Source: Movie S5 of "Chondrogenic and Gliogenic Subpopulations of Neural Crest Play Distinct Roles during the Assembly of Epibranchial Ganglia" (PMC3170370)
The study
The authors use zebrafish mutants and morphants in which different neural crest populations (glia-forming or cartilage-forming) are altered, and examine the development of the epibranchial ganglia, whose neurons come from placodes and whose glia come from neural crest.

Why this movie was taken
It shows a living, sedated sox10 mutant larva; earlier work found that this mutant lacks or has greatly reduced neural crest-derived cranial glia, while its head cartilage is normal. A wildtype larva was filmed for comparison in a separate movie. The transgene TgBAC(neuroD:EGFP)nl1 marks the cranial ganglia (EGFP, shown as white on black). Single panel, region around the otic vesicle; no structures are labelled. Each frame is a confocal z-projection, one every 15 min for 17.25 h, with a printed clock from 80.00 to 97.25 hpf (hours post-fertilization). Orange arrows were added by the authors. Some frames are repeats. Scale bar 50 µm.

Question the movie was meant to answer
In a larva lacking these glia, what do the shape and organization of the cranial ganglia, and the positions of their cells, do over this period?

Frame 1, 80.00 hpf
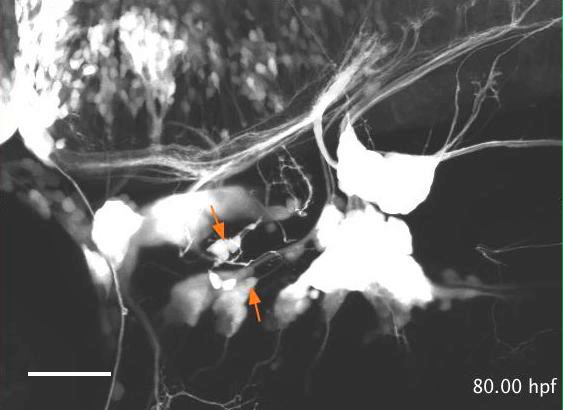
Cranial sensory neurons around the otic vesicle are already gathered into ganglia and wired at 80 hpf in this sox10 mutant. The neuroD:EGFP reporter shows neurons and their axons, so the missing glia are inferred from earlier work. Epibranchial neurons normally arise in placodes, delaminate, gather above the pharyngeal arches, and send one axon to the hindbrain and another to the periphery, relaying taste and visceral signals. Neural crest supplies the satellite glia and Schwann cells that wrap them.

With the eye to the left, the crescent-shaped ganglion giving off a caudal nerve is probably the posterior lateral line ganglion. The lobed mass below it is probably the vagal complex, with small ganglia sending fibres toward the arches. The paler ventral cluster in front is probably glossopharyngeal, and the group near the hindbrain tract statoacoustic. Central axons run in bundles, so the basic layout has formed despite the mutation.

One of the authors' arrows marks a bright, process-bearing group between the statoacoustic and glossopharyngeal ganglia. The other marks a small pale knob on the caudal corner of the glossopharyngeal cluster, just beyond two very bright cells on its dorsal edge. These could be neurons at or outside a ganglion's border; neurod reporters also label the inner ear (PMC3250405), so the bright cells could belong to the ear. Whether any are displaced cannot be judged from one time point. Saturated signal hides cell boundaries inside the brightest ganglia.

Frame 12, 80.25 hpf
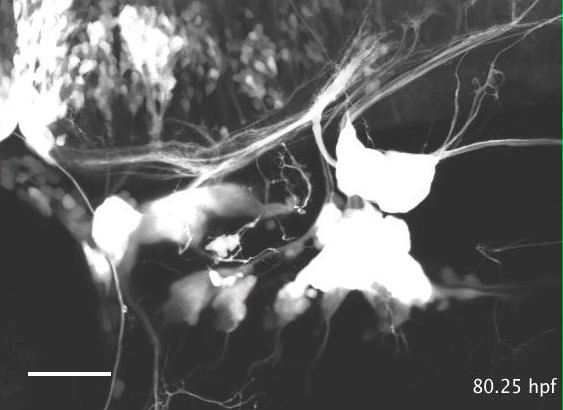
Over these 15 minutes the ganglia hold their places: the probable posterior lateral line, vagal, statoacoustic and glossopharyngeal groups keep their outlines, and the central axon bundles stay on course. Most neurons therefore show no rapid drift, though a single interval says little about whether the ganglia stay stable without glia.

The small cell groups in between look more changeable. The two bright cells on the dorsal edge of the probable glossopharyngeal ganglion, which the arrows do not mark, now have a short bright extension on their caudal side. This may be one cell changing shape or another starting to separate, but their brightness hides the boundaries. The pale knob that the lower arrow did mark stays joined to the ganglion's caudal corner. The arrowed group nearer the statoacoustic ganglion keeps its place beside the same fine branched processes.

Dorsal to the lateral line ganglion, a fine terminal arbor changes from spread branches to a more looped tip. Sensory endings commonly extend and retract this way while their parent axons stay fixed, so this is probably routine remodelling, not evidently an effect of missing glia.

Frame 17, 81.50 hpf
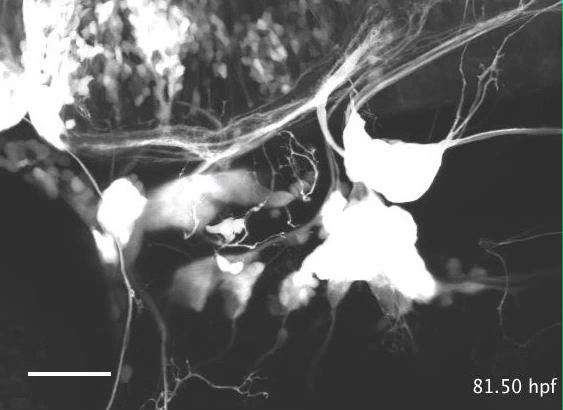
The ganglia keep their arrangement over this longer interval. The lateral line, vagal, statoacoustic and glossopharyngeal groups move dorsally and caudally with the hindbrain tracts, the anterior ones rising most (about 10 µm), so the head is tilting as a whole; neurons are not migrating relative to one another. The lateral line nerve exit stays about 201 µm from the most anterior bright ganglion. With crest glia reported to be lacking, the large ganglia do not loosen or fuse in these 75 minutes.

The small cell groups again change most. The bright bodies on the glossopharyngeal ganglion draw together into one smooth crescent by about 80.75 hpf and stay that way, which weakens my earlier suggestion that one of them might be separating. The arrowed pale knob on the ganglion's caudal corner becomes a more distinct rounded projection. The group beside the statoacoustic ganglion becomes more angular, with a pointed rostral extension, probably by local protrusion; overlapping cells could look similar.

The dorsal sensory arbor loses its looped tip and re-forms short branches while its parent fibres stay put, consistent with continuing exploration by its endings.

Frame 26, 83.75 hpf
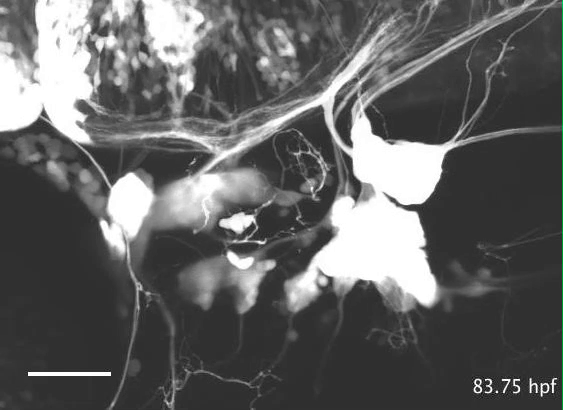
The ganglia still hold together and keep their order, but they draw slightly closer along the head-tail axis. The anterior ganglia and vagal complex shift caudally while the nerve exit of the probable posterior lateral line ganglion barely moves, shortening the span from that exit to the most anterior bright ganglion from about 201 to 196 µm. This could be gentle compaction, or the larva bending or turning; no neurons visibly leave a large ganglion.

The arrowed pale knob on the glossopharyngeal ganglion lengthens caudally and narrows at its base, so a cell or pair of cells may be starting to pull away. The bright crescent beside it stays intact. The group beside the statoacoustic ganglion stretches rostrally and then blunts, consistent with a transient protrusion.

Axon endings change more. Ventral vagal fibres extend and form a looped, branched arbor by about 83.5 hpf, while the arbor near the otic vesicle rounds into a fuller network. The nerve below the most anterior ganglion sprouts short twigs and a first fine side fibre. A fine fibre caudal to the vagal complex dims, but its course can still be followed, so it has probably changed depth and not retracted.

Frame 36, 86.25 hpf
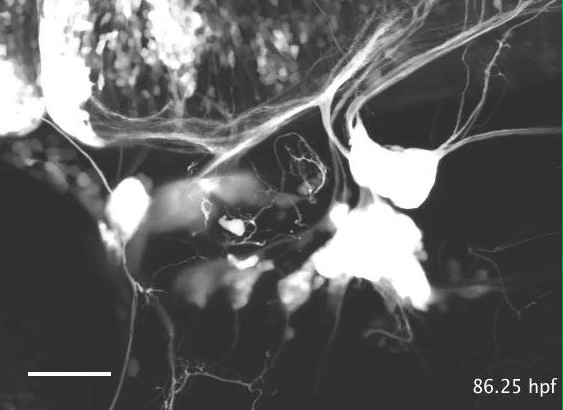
The large ganglia keep their shapes, neighbours and nerve roots through these 2.5 hours, so their neurons still hold together although this mutant is expected to lack most cranial glia. All shift toward the head, but the caudal ganglia about twice as far as the anterior ones, so the span between them shortens by another 2 µm. Larval movement alone would not do this unless the head also turned, so gentle compaction stays possible.

The bright outlying cells lose material. The group beside the statoacoustic ganglion breaks up on its caudal side at 84.25 hpf, where its body edge and a neighbouring branch become beaded. It then pushes out a rostral arm, longest at 85.50 to 85.75, and withdraws it; by 86.25 its bright area is about half that at 83.75. Fragmentation of a process or cell fits this better than simple probing. The crescent on the glossopharyngeal ganglion stays in place but also loses brightness, faster than the ganglia do. The pale knob remains attached.

Axons keep remodelling. A fine side fibre from the most anterior nerve advances caudally by about 20 µm, roughly 8 µm/h, arching over the glossopharyngeal ganglion. The ventral vagal arbor simplifies from loops to a hooked process, and the fine caudal fibre shows a forked ventral tip.

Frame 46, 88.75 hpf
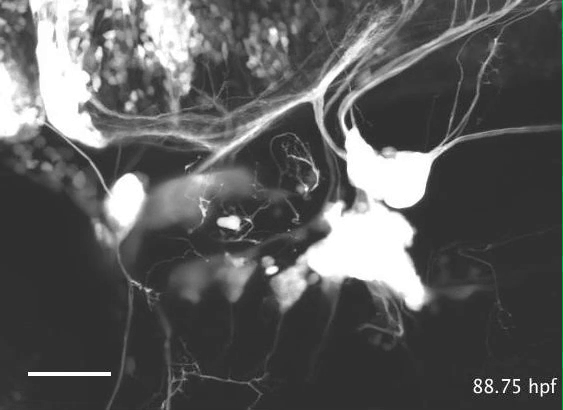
The pale knob on the probable glossopharyngeal ganglion breaks away, the first clear change of cell position in this mutant. It was one of the spots the authors arrowed. The bright crescent beside it has been fading in place, and at 88.00 hpf a bright bead appears where it meets the knob. By 88.25 a bright body lies against the knob and the crescent has dimmed further; by 88.50 the knob has rounded up and lost contact with its ganglion. At 88.75 one pale round body and one small bright one lie in the gap before the next small ganglion. The bead has moved about 12 µm caudally in 45 minutes, and the crescent's remnant stays behind.

Loosely attached neurons may be moving between ganglia, perhaps because glia no longer hold them. The sudden rounding and the bright fragment would also fit dying cells or EGFP-filled debris carried by a phagocyte, and the reporter alone cannot separate these.

The large ganglia keep their outlines and nerve roots, and the cells beside the statoacoustic ganglion stay put. Paler round cells become clearer along the dorsal edges of the lateral line and vagal ganglia, perhaps through a slight depth change. The caudal fibre's forked tip becomes a small ventral tuft, consistent with continued remodelling.

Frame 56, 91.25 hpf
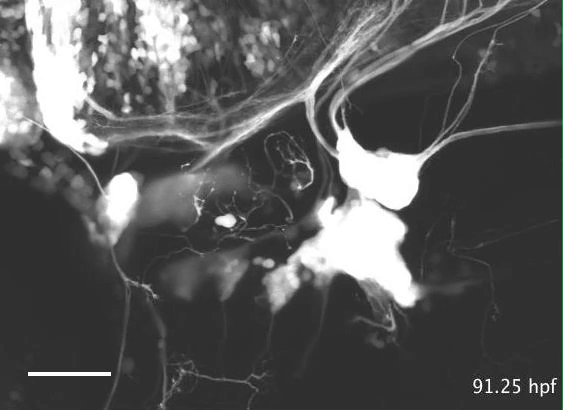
The detached cells settle in the gap and do not travel on. At 89.00 hpf there are three bodies: two pale ones, with the knob now appearing as a pair, and the bright fragment from the crescent. Between 89.25 and 89.50 the bright fragment disappears while both pale bodies stay. Its abrupt loss fits debris or a dying cell, since EGFP is quenched in acidic phagosomes, but merging with a pale body or moving out of depth would look alike. The pale pair then keeps close to the edge of the next small ganglion, drawing only a micrometre or two apart, and the crescent's remnant fades.

The large ganglia keep their outlines and roots. A small dark spot opens in the rostral vagal complex by 90.75 hpf and persists at 91.25. It may be an unlabelled cell, a gap between neurons or a vacuole, revealed as the surrounding signal falls below saturation.

The cells beside the statoacoustic ganglion stay in place but keep shrinking slightly while neighbouring fine branches spread. The fine fibre over the glossopharyngeal ganglion, which had paused with a swollen tip, now runs on to meet those branches. The headward shift is shared by all ganglia, though slightly larger caudally, so most of it is movement of the larva.

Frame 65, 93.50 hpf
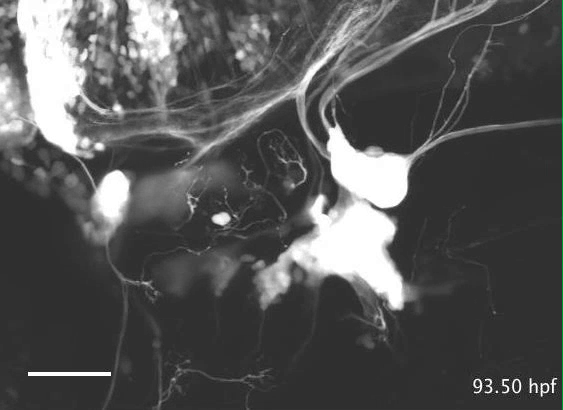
The caudal of the two pale bodies comes to touch the next small ganglion by about 92.00 to 92.50 hpf without really travelling: its centre stays some 15 µm from the ganglion's centre throughout, so the contact comes from small changes in shape at their edges. It remains a separate round body, and its partner stays apart on the rostral side. A loosely held neuron could be joining the ganglion, but both bodies stay small, grow dimmer and show no clear axon, so debris or a phagocyte remains possible.

The large ganglia still keep their shapes and roots in this mutant, and their shared headward shift is larval movement. At the dorsal rostral corner of the vagal complex, a hooked group of bright cells stands out from the main mass as a notch beside it widens, exposing paler round cells. Local cell rearrangement could do this, but so could fading of saturated signal.

Axon endings keep turning over. Branches near the otic vesicle sprout new twigs, some beside the compact statoacoustic group thin, and the caudal fibre's tuft shrinks to a small knob, probably by retraction.

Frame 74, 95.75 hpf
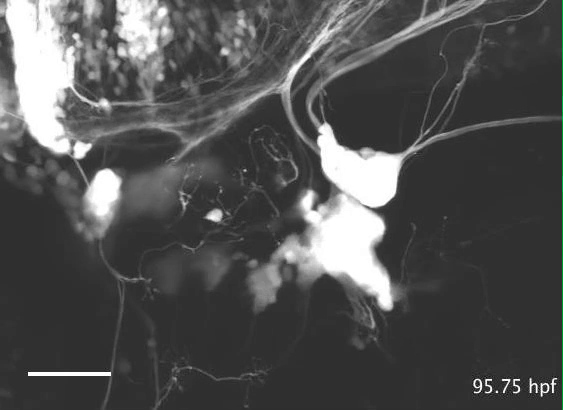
The cells beside the statoacoustic ganglion protrude again as they shrink. They bud a second lobe by 94.25 hpf and stretch it into a rostral point at 94.50. The point thins but persists until about 95.50 and is nearly gone by 95.75, leaving a teardrop body that has barely moved relative to its neighbours. The body is smaller than at 93.50, continuing a gradual loss. Shrinking with fading could mean early degeneration, but sinking in depth or losing reporter would look alike.

The vagal complex loosens in appearance at its rostral side, progressively from about 94.25 hpf: the bridge to its rostral lobe dims, the dark gap stands out and rounded cells become visible. Its caudal edge and main mass hold. Neurons could be spreading apart without glia, but reporter fading would also unmask gaps already present. The other large ganglia keep their shapes and drift headward together as the larva shifts.

The caudal fibre, although dimmer, extends beyond its former knob and ends in faint twigs, so the earlier retraction was temporary. The small pale body against the next ganglion stays where it was and does not merge.

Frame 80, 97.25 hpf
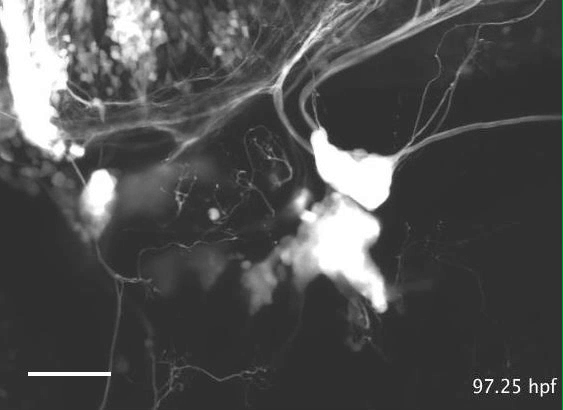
The cells beside the statoacoustic ganglion collapse into a small sphere. Their teardrop body turns ragged and angular at 96.00 hpf, losing about half its labelled area in 15 minutes, rounds up by 96.25 and then stays small, dim and nearly still to the end. An abrupt change from ragged to round, without renewed probing, strengthens the case for degeneration or engulfed debris. A living cell that has withdrawn its processes remains possible, since neuroD:EGFP reports neither death nor phagocytosis.

The vagal complex does not keep loosening. Cells in its rostral bridge shift and fade unevenly, but the bridge still joins the lobe to the main mass and the dark gap becomes shallower, which weakens my suggestion that neurons were spreading apart.

The lateral line ganglion, main vagal mass and nerve roots end much as they began, while fine endings keep reshaping. The pale body detached from the glossopharyngeal ganglion still sits, separate and dim, against the next one. In this larva, then, instability is concentrated in small outlying groups. One animal cannot show that missing glia are the cause.

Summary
Placode-derived cranial sensory neurons gather into ganglia, wire centrally to the hindbrain and peripherally to their targets, and normally become wrapped by crest-derived glia. In this sox10 mutant, the ganglia and tracts are already laid out at 80.00 hpf; the glial loss is known from earlier work and not seen here. The large ganglia, whose identities are inferred from position, keep their order to 97.25 hpf. They do not stay unchanged: the caudal and anterior ganglia draw about 8% closer, the rostral vagal complex looks more irregular after about 93 hpf, and anterior ganglia, vagal roots and branchial nerves dim.

Small outlying groups change most. A pale knob arrowed by the authors lengthens from the caudal corner of the probable glossopharyngeal ganglion and breaks off between 88.25 and 88.50. A bright crescent beside it fades and sheds a bright bead that vanishes by 89.50. Two pale bodies remain against the next small ganglion without merging. Cells beside the statoacoustic ganglion shrink from about 84 hpf, extend and retract arms, and collapse to a small sphere by 96.25. Fine axon endings remodel throughout.

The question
The movie answers partly. Most ganglia keep their relative positions and do not fuse or disperse (80.00, 88.75 and 97.25 hpf). A few cells at or outside ganglion borders are unstable: the knob detaches (88.25 to 88.75), and the statoacoustic-side cells fragment and round up (84.25 to 96.25). The wildtype larva filmed over the same hours is a useful check. Its ganglia also draw together, by about 5 to 8%, its saturated ganglia also fade, and its rostral vagal lobe also thins and shows rounded cells, so compaction, dimming and vagal segmentation are not signs of missing glia. Small bright process-bearing groups along its ventral ear margin dim too, but stay in place, and no comparable body crosses between ganglia. Organization in the mutant is therefore broadly kept but locally disturbed. One larva of each kind cannot prove that missing glia cause this, and fading and projected depth leave it unclear whether living neurons moved. Other work supports a role for crest: zebrafish lacking it have disorganized, reduced cranial ganglia (cited in PMC3866233).

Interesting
The knob lengthens for hours, then rounds up and detaches within about half an hour of a bright bead reaching it. Neurons at a ganglion's edge may escape when glia do not hold them, or a phagocyte may be carrying EGFP debris. I am confident of the detachment, not its cause. Live death and macrophage reporters, with sox10 siblings filmed alongside, would test this.

The bright crescent and statoacoustic-side cells both lose material from about 84 hpf, before the large ganglia fade much. They resemble the bright groups along the wildtype ear margin, so they may be ear cells or nerve endings and not misplaced ganglion neurons; sox10 loss could then act through the ear. This is a guess. A hair-cell or otic marker would test it.

The nerve rostral to the otic region gains a bushy side branch, and a fine fibre, first seen by 83.75, advances about 20 µm by 86.25, pauses with a swollen tip, and runs on to the statoacoustic-side branches by 91.25. The steady advance suggests real axon growth, perhaps less restrained without glia, though entry into the imaged depth is not excluded. Single-neuron labelling in mutants and wildtype would show its source and frequency.

